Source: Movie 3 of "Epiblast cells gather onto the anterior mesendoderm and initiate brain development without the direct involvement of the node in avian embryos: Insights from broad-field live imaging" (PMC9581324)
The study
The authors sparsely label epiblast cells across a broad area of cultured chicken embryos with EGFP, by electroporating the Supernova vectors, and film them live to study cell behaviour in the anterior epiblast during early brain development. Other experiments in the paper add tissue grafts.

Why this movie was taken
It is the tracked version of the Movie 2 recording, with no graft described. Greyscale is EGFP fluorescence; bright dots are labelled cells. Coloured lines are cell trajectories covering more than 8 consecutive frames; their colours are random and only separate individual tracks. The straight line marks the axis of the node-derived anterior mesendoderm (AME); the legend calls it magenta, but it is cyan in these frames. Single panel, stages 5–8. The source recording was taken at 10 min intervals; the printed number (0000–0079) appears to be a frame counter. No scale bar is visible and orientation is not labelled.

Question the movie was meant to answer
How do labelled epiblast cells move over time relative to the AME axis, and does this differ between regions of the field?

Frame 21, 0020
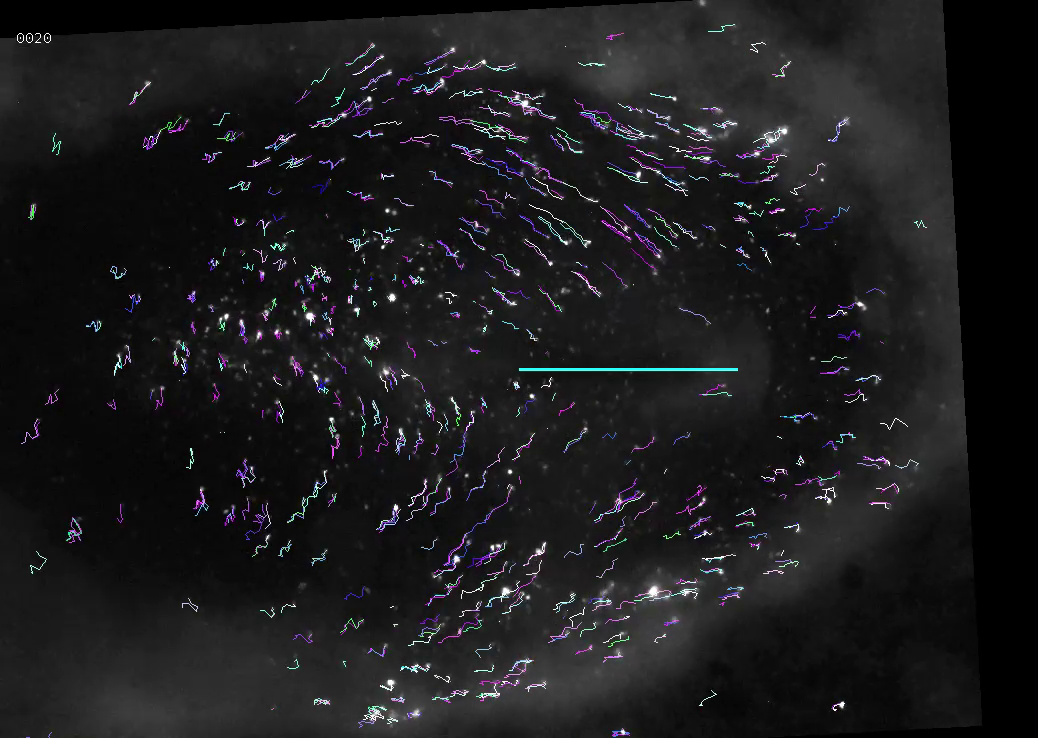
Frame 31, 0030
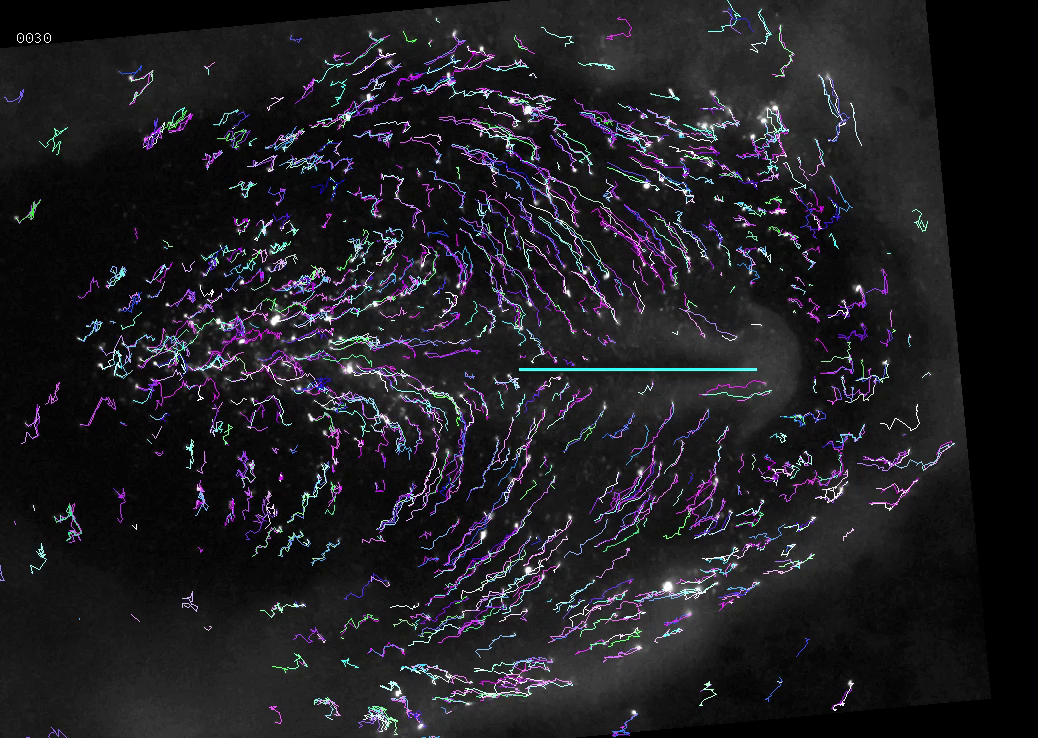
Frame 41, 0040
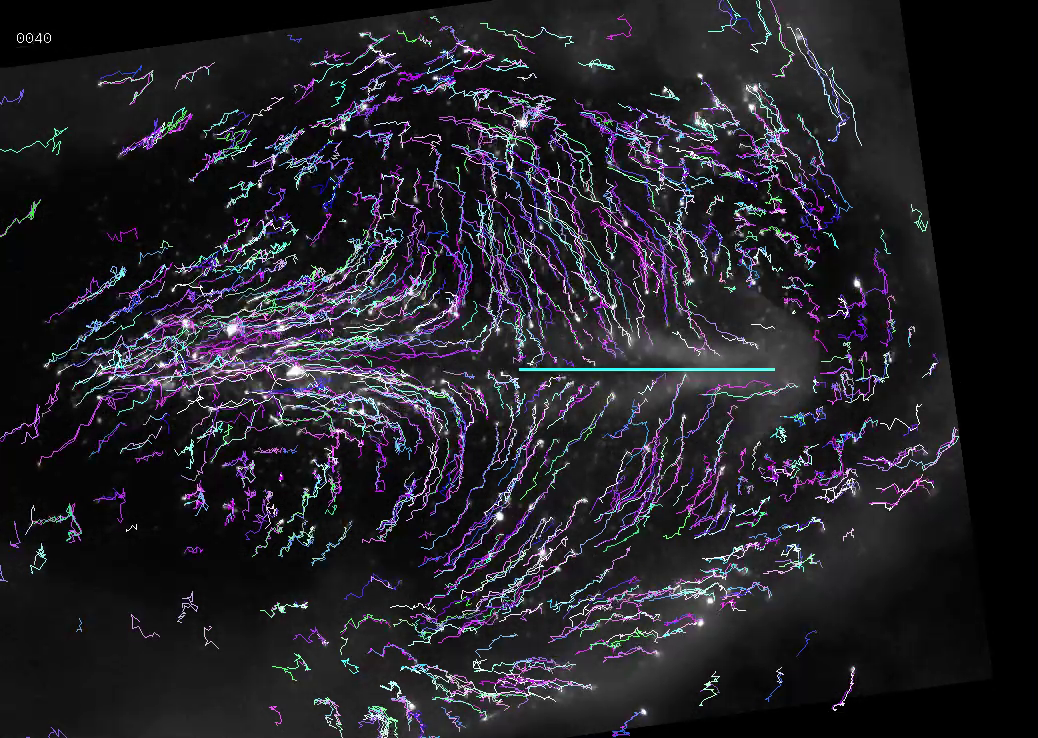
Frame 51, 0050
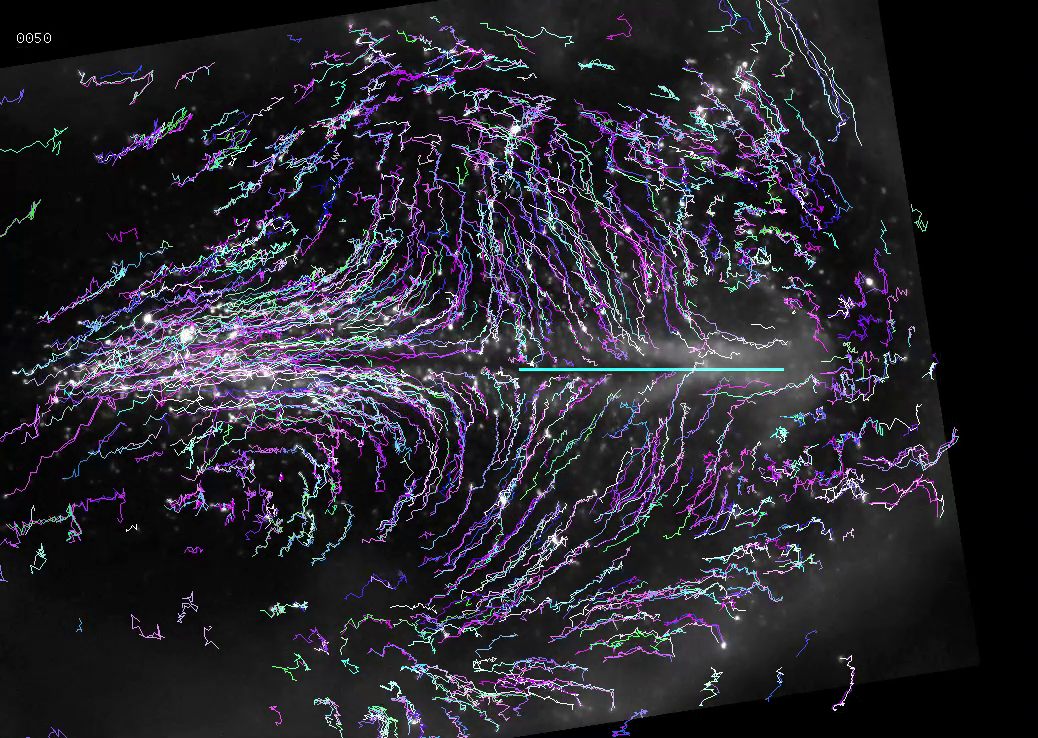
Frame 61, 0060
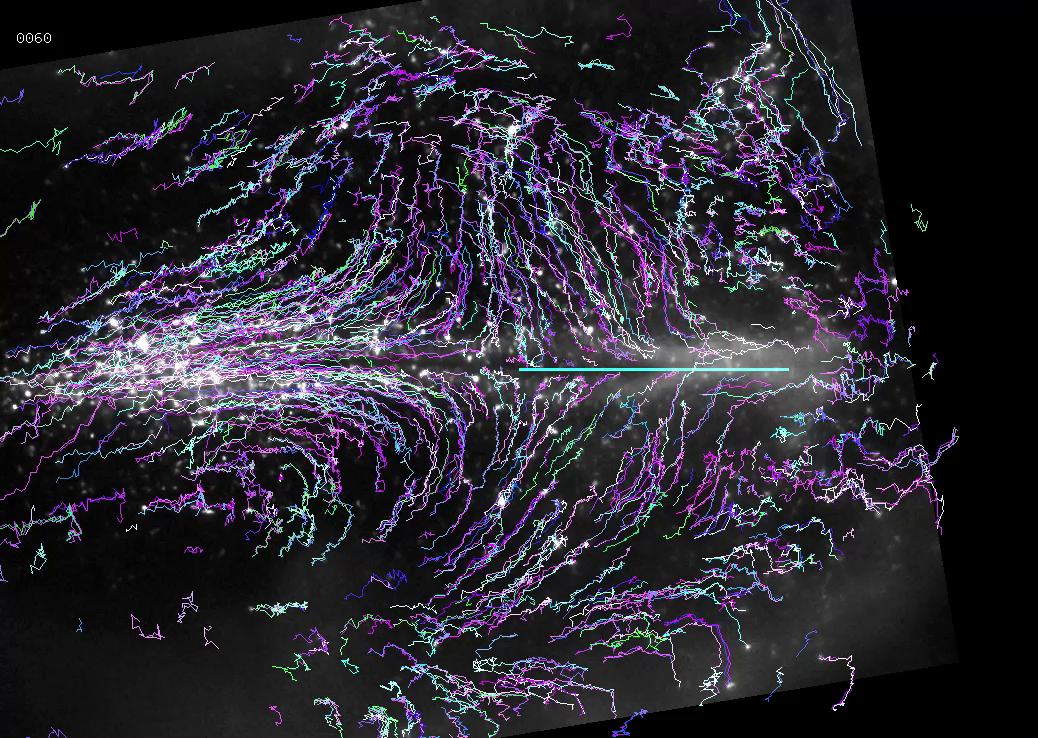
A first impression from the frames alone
Neighbouring flank cells part at a persistent divide near the AME base, some turning forward and others backward. Seen: tracks that start close together lateral to the AME base run inward, then split. More anterior ones head beside the AME, and more posterior ones curve into the backward stream. The divide appears by about 0030 on both sides and stays near the AME base to the end, although the base itself changes direction in the dish. Re-registration moves the apparent stagnation point but cannot make neighbours separate, so the divergence is real. Established: in tracked chick embryos, brain and spinal cord precursors take different routes. Inference: the divide may mark a future brain/spinal cord or hindbrain boundary, or a mechanical saddle set by where the AME ends.

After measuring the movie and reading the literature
Future brain and spinal cord cells stretch apart
In early chick embryos, cells beside the start of the head axis stretch apart forwards and backwards, a split the same group has published as brain and spinal cord streams; the zone of strongest stretching does not stay at that spot but shifts backwards, largely carried with the tissue.

Not tested, first: the node is unlabelled, no fate stain could be matched to these tracks, and the grafts have too few labelled cells behind them to test a saddle at the mesendoderm's end. What follows is movement, not cause.

As the chick head axis forms, epiblast cells stream to the midline. The first reader saw neighbours part near the base of the anterior mesendoderm, some turning forward and some backward.

The parting is real in 2 of 2 inner flanks of this embryo. I re-tracked the raw recording in Movie 3's axis frame (2502 tracks). Axial motion reverses near the base on both sides. The reversal's fixed position is partly imposed, because the authors hold the stage 5 node position at the axis end. The gradient of axial velocity does not depend on that. It peaks at about 0.03 per 10-minute frame, with small values on either side until about frame 44, and with lateral narrowing. Neighbours there separate by about a third in 200 minutes. This is a broad convergent extension zone, not a sharp line. Outer flanks show it weakly or not at all.

It does not persist at the base. The peak lies near the base at frames 20-28, about 285 µm behind at 28-36, and about 225 px behind by the end. It passes over about 300 µm of tissue by frame 48; from then on it moves with the tissue, which weakens the idea of a continuing wave. A second, weaker stretch zone appears ahead of the base later. In Movie 6, a grafted host, the peak also moves rearward, largely carried with tissue. Movie 5 is unresolved. So the shift is seen in 2 of 3 embryos.

The biology was already in print. The primary paper describes an axial zone moving forward and a post-node zone moving backward, probably to anterior spinal cord. The nearest paper, from 2024, describes brain precursors going medio-anteriorly and spinal cord precursors medio-posteriorly beside a cyan mesendoderm line, with a vector field. The source review plots the split in Fig. 2B without discussing it in the text I read, and places the brain's posterior limit about 300 µm behind the anterior node end.

My reading: two known streams, separated by a zone of convergent extension. Whether that zone follows the regressing node or belongs to cells near the brain/spinal cord boundary is open: the early shift favours the first, the late behaviour the second. What is left as new is modest: a measured stretch maximum that leaves the base.

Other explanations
1. Registration artefact only (about 3%). The pinned base imposes the stationary zero and its apparent persistence, but du/dx is independent of translation and peaks locally.
2. A fixed material region at the brain/spinal cord boundary (about 25%). For: from frame 48 the peak stays on tissue that started about 350 µm behind the base, near the published 300 µm brain limit; the frames 28-36 peak is about 285 µm behind. Against: between frames 24 and 48 it passes over about 75-80 px of tissue in Movie 2. Test needed: OTX2/GBX2/HOX staining of this embryo; not available here.
3. Mechanical saddle set by where the AME ends (about 15%). For: early peak at the base. Against: the peak leaves the drawn base by over 200 px. The needed test, a peak behind a graft-derived AME, could not be made in Movies 5 or 6: no such peak was identified and labelled cells there are too sparse.
4. Uniform stretch. Rejected for frames 20-44, where both flanking values are far below the peak; weaker later.
5. Tracking artefact. Unlikely: left and right inner flanks analysed separately shift alike (-75 to -225 from frames 30-40 to 70-78), and Movie 6 agrees in direction.

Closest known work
Nearest: PMC10884098 (opened), same group 2024. Caption and text of Fig. 1B-C: trajectories beside a cyan AME line, brain precursors medio-anterior (green arrows), spinal cord precursors medio-posterior (orange arrows), vector field, 138 ± 39 µm/h; spinal cord precursors mapped behind hindbrain. Same: the split and the fate reading. The figure itself was not viewed.
PMC9017232 (opened), primary paper for this movie, three embryos: axial zone b forward, post-node zone c backward, likely anterior spinal cord. Same: both streams.
Left as new: only the measured stretch-rate maximum and its rearward displacement, not found in the passages read of either paper.
PMC8260230 (not opened; title and opening): streak regression and neuromesodermal progenitor fate. PMC4958456 (not opened; abstract opening): review of spinal cord origin.

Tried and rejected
Claims narrowed on checking: that the peak sweeps continuously through the tissue; advected lines show it does so only until about frame 48 in Movie 2, and over only 50-80 px of starting tissue in Movie 6. First registration script returned nothing, probably too slow; redone at half resolution. The axial-profile script stopped on the last window of the right outer band. Two-dimensional strain maps gave strong values at coverage edges, not interpreted. Midline darkness as a node marker is noisy. Grafts as a test of the AME-end saddle: coverage insufficient. Sharp sorting boundary: rejected, gradient smooth. Searches showed no title or abstract opening reporting the moving stretch zone; a limited search.

